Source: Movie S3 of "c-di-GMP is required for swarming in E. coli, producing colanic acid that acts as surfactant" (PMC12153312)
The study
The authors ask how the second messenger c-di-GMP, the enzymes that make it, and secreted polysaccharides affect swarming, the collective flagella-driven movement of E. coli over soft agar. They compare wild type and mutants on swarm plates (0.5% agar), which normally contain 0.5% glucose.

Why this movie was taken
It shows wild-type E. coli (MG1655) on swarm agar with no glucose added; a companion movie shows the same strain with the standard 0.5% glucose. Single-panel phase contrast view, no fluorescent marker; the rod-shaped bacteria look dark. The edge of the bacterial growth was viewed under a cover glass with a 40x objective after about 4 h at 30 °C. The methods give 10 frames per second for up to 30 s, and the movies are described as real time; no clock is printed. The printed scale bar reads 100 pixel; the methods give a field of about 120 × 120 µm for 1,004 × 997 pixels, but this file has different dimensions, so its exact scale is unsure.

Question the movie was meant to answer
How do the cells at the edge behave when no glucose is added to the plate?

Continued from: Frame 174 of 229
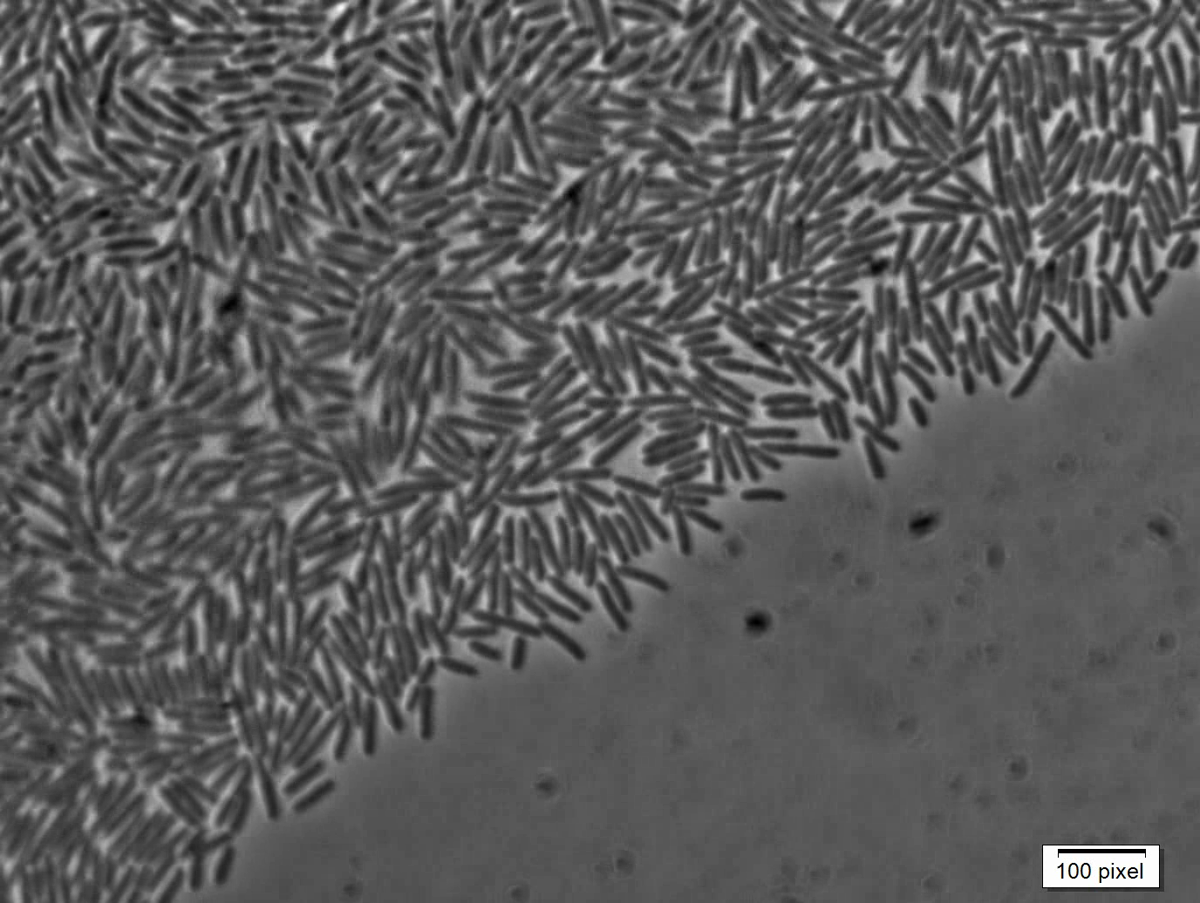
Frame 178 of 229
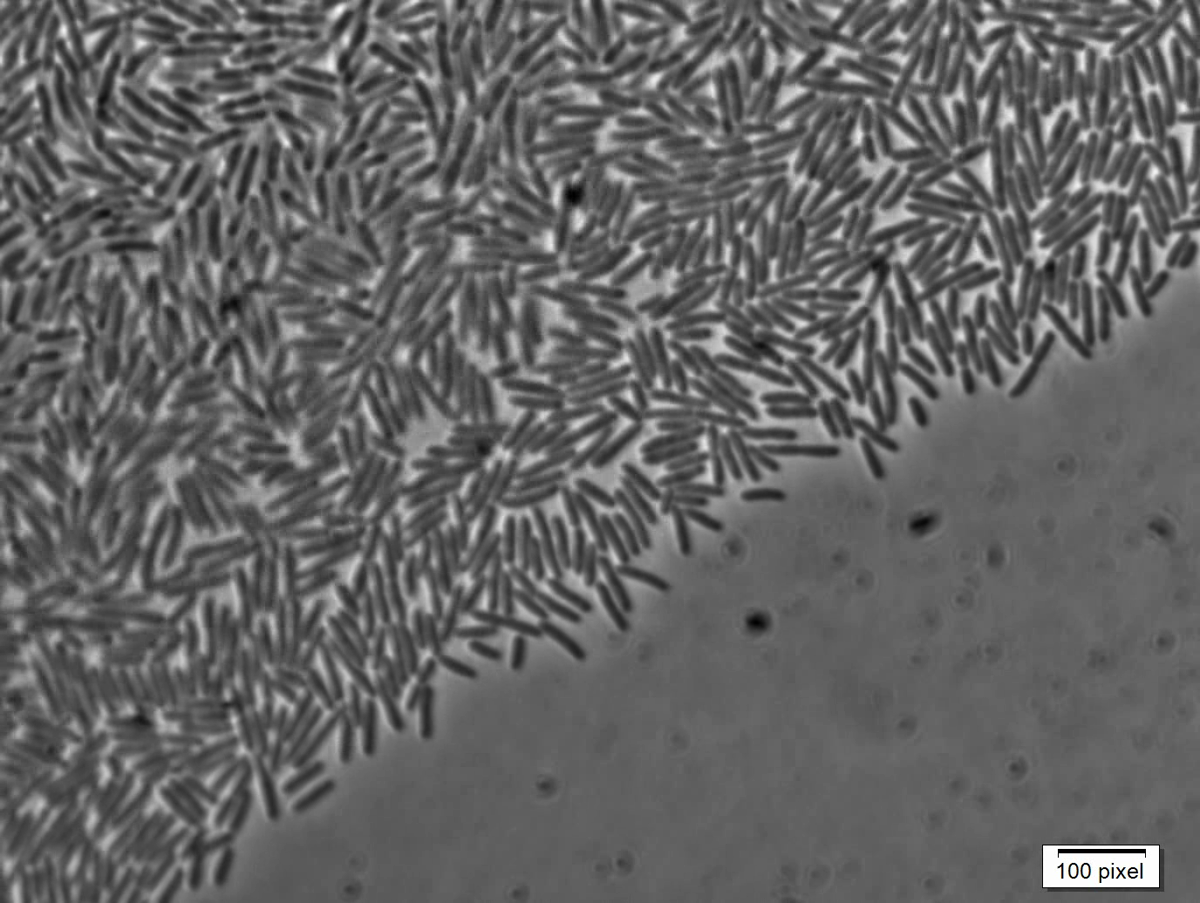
The swarm turns the small fans left by the last stream back into aligned blocks within a few tenths of a second, and motion passes between neighbouring blocks without reaching the front. By about 0.1 s several rods in the upper interior lie parallel and nearly upright. They then shift rimward together by roughly half a cell length before slowing, while a longer stream of slanted rods forms alongside and is still blurred at the end. The ability of a block to move while keeping its order suggests that side-by-side contact need not mean arrest: these rods probably swim or are carried together.

On their rimward side, a crosswise stack keeps its arrangement for the last 0.3 s, even as a clearing opens between it and the upright rods. The stack thus marks a local boundary to the flow, probably because its rods resist pushes broadside.

The rim rods, including the V-shaped pair, and the front do not visibly move, too brief a test to separate film-edge confinement from other causes.

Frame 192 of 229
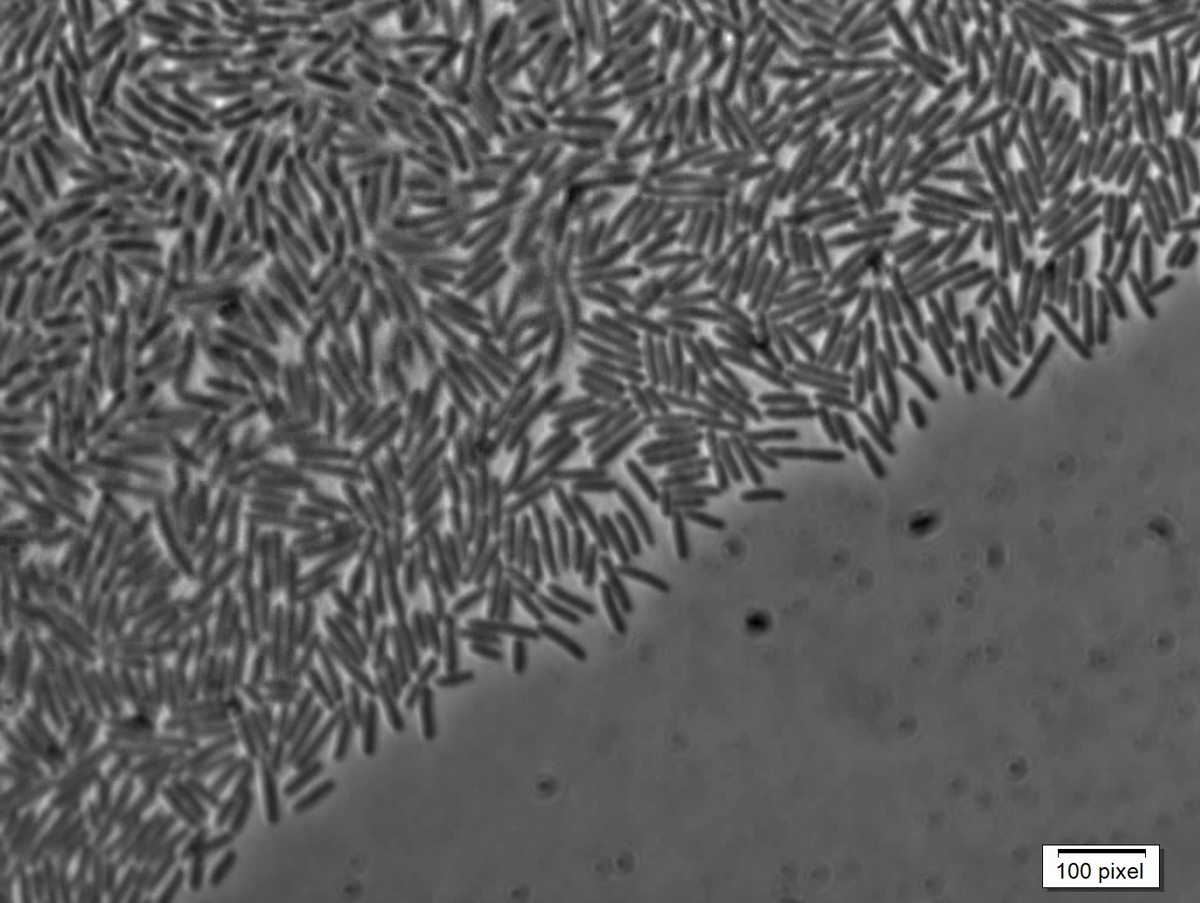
The swarm runs through another full cycle of packing and flow in about 1.4 s, and this time one push does reach the front. Within about 0.3 s a rod behind the rim swings upright and slides rimward by about half a cell length until its end meets an edge cell. That slanted cell flips nearly flat and by about 1 s is displaced outward by about a quarter of its length. Both then stay, so the edge gives way locally under a direct shove. A film boundary that yields a little explains this better than firm adhesion of the whole edge cell.

Elsewhere the interior's motion is absorbed. Slanted and upright rods nearly fill the clearing behind the quiet margin within 0.2 s. By 0.5 s a ladder of nearly upright rods has assembled deeper in, while a blurred band of crosswise rods sweeps the left flank. The ladder has broken into a fan by about 0.7 s, and by the end a narrow, blurred stream bends through its rimward side. Such repeated buckling suggests sustained propulsion rather than a burst running down, so the cells probably still have energy without added glucose. A crosswise stack beside that stream keeps its order over the last 0.7 s, as though deflecting the flow along its flank.

Along the rim, the V-shaped pair closes until its rods lie nearly parallel. The rest of the front and the core of the deep quiet patch hold.

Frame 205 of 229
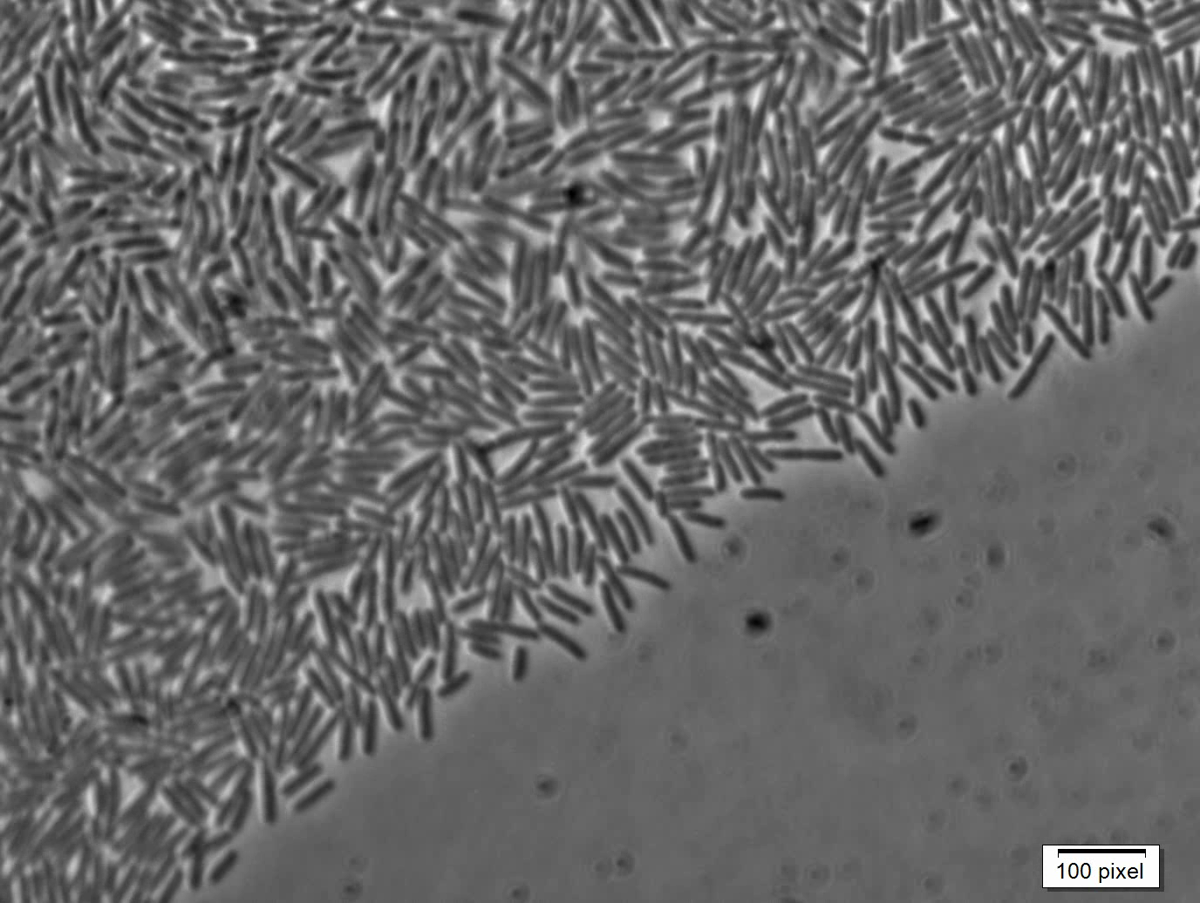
The swarm now breaks the crosswise stack that seemed to deflect the flow, so such a stack is only a temporary barrier. Within 0.2 s the stream alongside it gives way to a long clearing, while the stack keeps its order. By 0.4 s rods have entered much of that space, and by 0.7 s mostly slanted rods occupy both it and the stack's site. Removing close neighbours on one flank probably freed rods to turn, though incoming pushes may also have levered the stack apart.

Just rimward, loosely spaced slanted rods close into a tight side-by-side raft that holds for the last 0.6 s, so the quiet margin can re-form by compaction. Activity continues elsewhere: a ladder assembles farther up the colony, and rods on the left flank curve around a brief clearing.

At the edge, the cell shoved outward earlier is still pressed by the upright rod behind it; it tilts steadily steeper and creeps slightly farther out, while another upright rim rod only tilts. The rest of the front, with its now parallel protruding pair, and the core of the deep quiet patch hold, still consistent with confinement at a film edge that yields slowly.

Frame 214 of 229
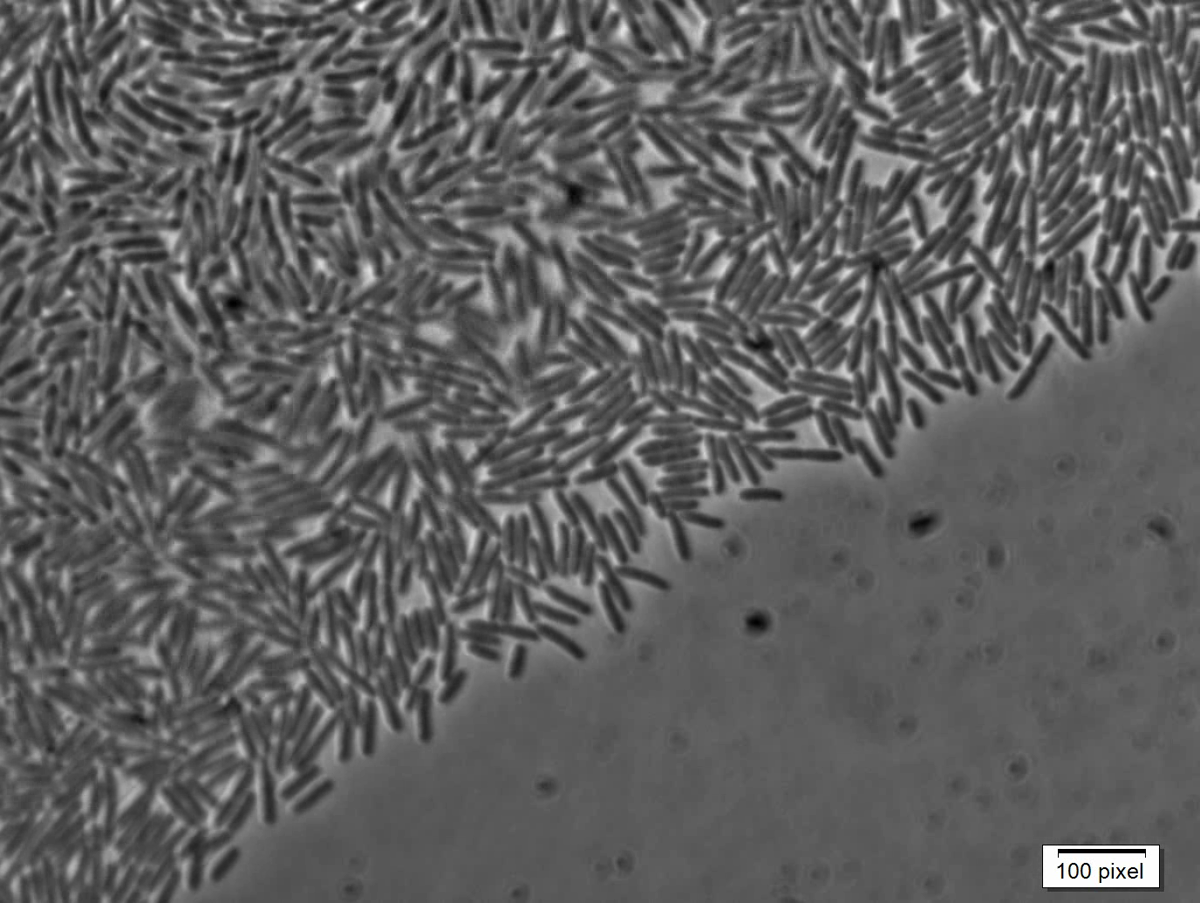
The swarm shears apart the compact slanted raft behind the quiet margin, so that compaction, too, is only temporary. The raft keeps its order for about 0.4 s. Its rods then slide past one another and tip flatter, and by the end they lie in longer, staggered rows over the same area. Rods that slip lengthwise like this are probably lubricated by fluid rather than glued together by matrix, though whether they swim or are dragged by neighbours is unclear.

Deeper in, a small block of slanted rods turns through nearly horizontal within about 0.2 s, and a clearing opens beside it. Blurred, nearly upright rods are entering this space by the end, with a blurred swirl next to them. On the left flank, an upright raft gives way to rods fanning out in several directions.

The crosswise stack nearest the rim holds, and a few edge rods only tilt. The front and the core of the deep quiet patch persist, again fitting film-edge confinement.

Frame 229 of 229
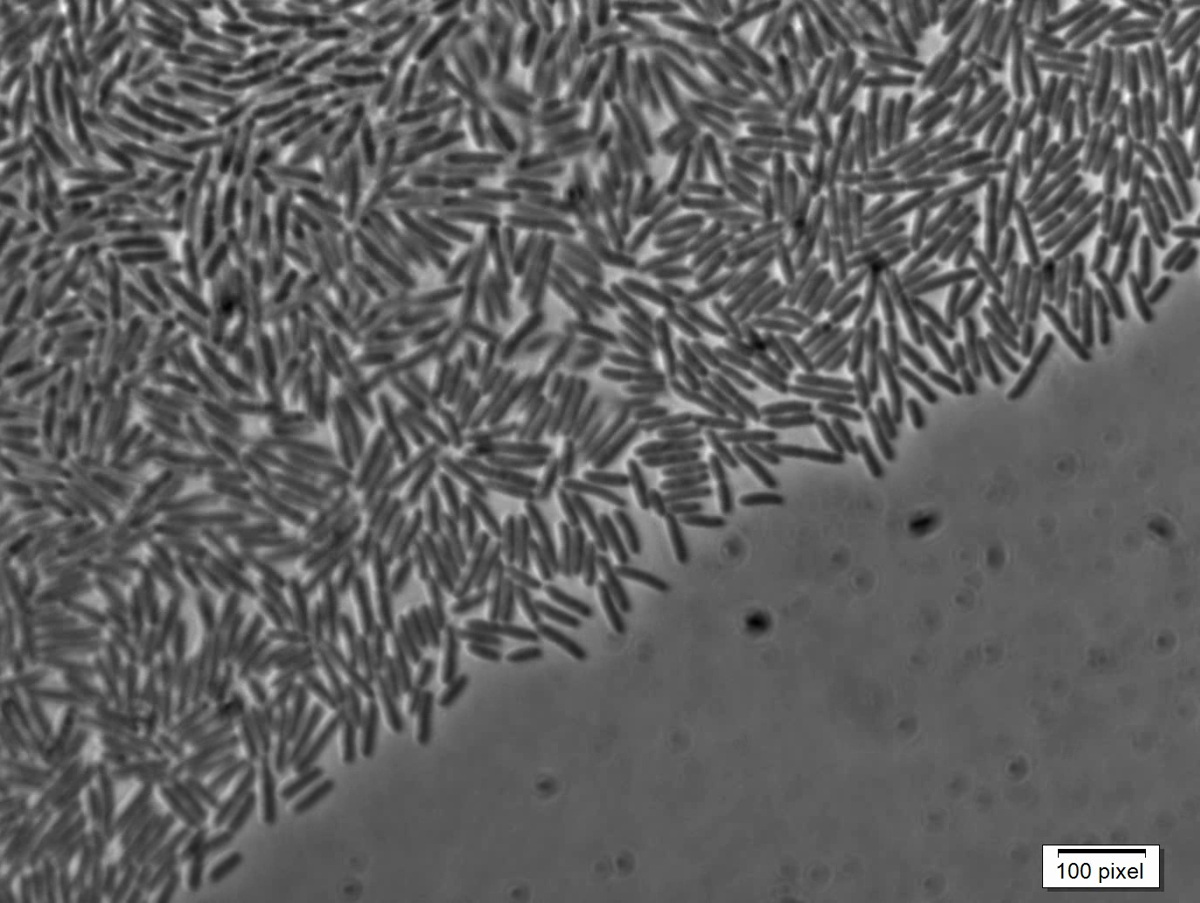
The swarm ends the movie still motile and still nearly held at its margin. The staggered rows behind the front give way over these 1.5 s. A fan of nearly upright rods presses against their rear by about 0.3 s, and by 1.3 s an upright raft, with only a few crosswise rods beside it, has largely replaced them. Deeper in, a clearing opens, a blurred crosswise stream sweeps its upper flank, and another clearing remains at the end.

At the rim, an upright rod that had kept its angle for about a second pivots nearly flat without advancing. The crosswise stack nearest the edge holds, and the deep quiet patch stays slow, although its rods have crept into a new arrangement since the start.

Over about 23 s, then, cells without added glucose sustain vigorous swimming, while the front creeps outward by only about a fifth of a cell length on average. That is faint spreading, not a complete stop. Supply or spread of the fluid film looks more limiting than motor power, though the cover glass may alter that film and polar attachment of some cells remains possible. This recording alone cannot show what glucose adds.

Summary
The wild-type *E. coli* formed a crowded, motile swarm inside a margin that hardly spread. From the first 1.3 s, interior cells shifted too fast for growth, so flagella must have powered the movement, although some rods were probably carried by neighbours. Collisions and shared fluid flow probably aligned the stiff rods into rafts. These rafts then slid, buckled into streams and swirls, and opened clearings that refilled, often within a second. A burst toward the rim at about 14.5 s was absorbed by packing, and the swarm was still turning over at 23 s.

Movement fell off toward the edge: in the outer two to three cell lengths most cells kept their places over a second, while four to five cell lengths in, the arrangement was lost within a second. Cells that arrived at the edge (about 3–5 s) lodged, and rim rods pivoted. The front was nearly, not fully, held: it crept outward by about a fifth of a cell length on average in 23 s, and some rim rods slid out by up to half a length. One edge cell backed into the crowd (about 16.5 s), and another was shoved outward by a rod sliding in behind it (about 18 s). The limit is probably the edge of the fluid film. The deep patch stayed slow throughout, but its rods crept into a new arrangement.

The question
Without added glucose, edge cells stay mostly in place, tilting, pivoting or creeping, while cells behind them swim vigorously. Frames 1, 73, 139, 174 and 229 show the interior rearranged each time against a nearly constant front. Frames 30–48 show a cell reaching the rim and stopping there.

The movie answers clearly how these cells behaved over 23 s, but only partly how the edge behaves in general: it is one field under a cover glass. The companion recording with 0.5% glucose (about 10 s) also has a quiet margin, about as deep or deeper, a swimming interior and a front that barely moves. A held edge is therefore not peculiar to glucose-free agar, and these short views show no clear loss of motility without glucose. With glucose one cell moved and turned just outside the edge, which no cell does here, but one cell proves little. The cause of the hold is not shown. Poor wetting fits best, while polar attachment or braked motors in some rim cells remain possible. Elsewhere, fermentation of added sugar is proposed to make osmolytes that draw water from the agar and drive spreading (PMC12632270), so glucose may matter more for spreading over hours than for swimming over seconds.

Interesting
1. Rim cells differ. One rod lying along the edge keeps its place and nearly its angle for most of the movie, while another turns by about 35° and slides outward (frames 1–139), one retreats and one is pushed out. Some cells may be attached, by one pole or more, and others only confined. The observation is sure, the cause is not. Label flagella, track both poles, and add surfactant or fluid.

2. A side-by-side stack just behind the rim survives all 23 s, though it slowly turns and some rods may have been exchanged, whereas interior rafts last about 0.5–2 s. Thin fluid, packing or secreted polysaccharide could stabilise it. I am confident that it persists. Track single labelled cells, measure film depth with tracer beads, and compare polysaccharide mutants.

3. Aligned rafts repeatedly buckle into swirls, suggesting active turbulence that mixes cells rather than spreading them. I am moderately sure. Measure velocity correlations, and mix in labelled, paralysed *motA* cells to separate swimming from being carried.

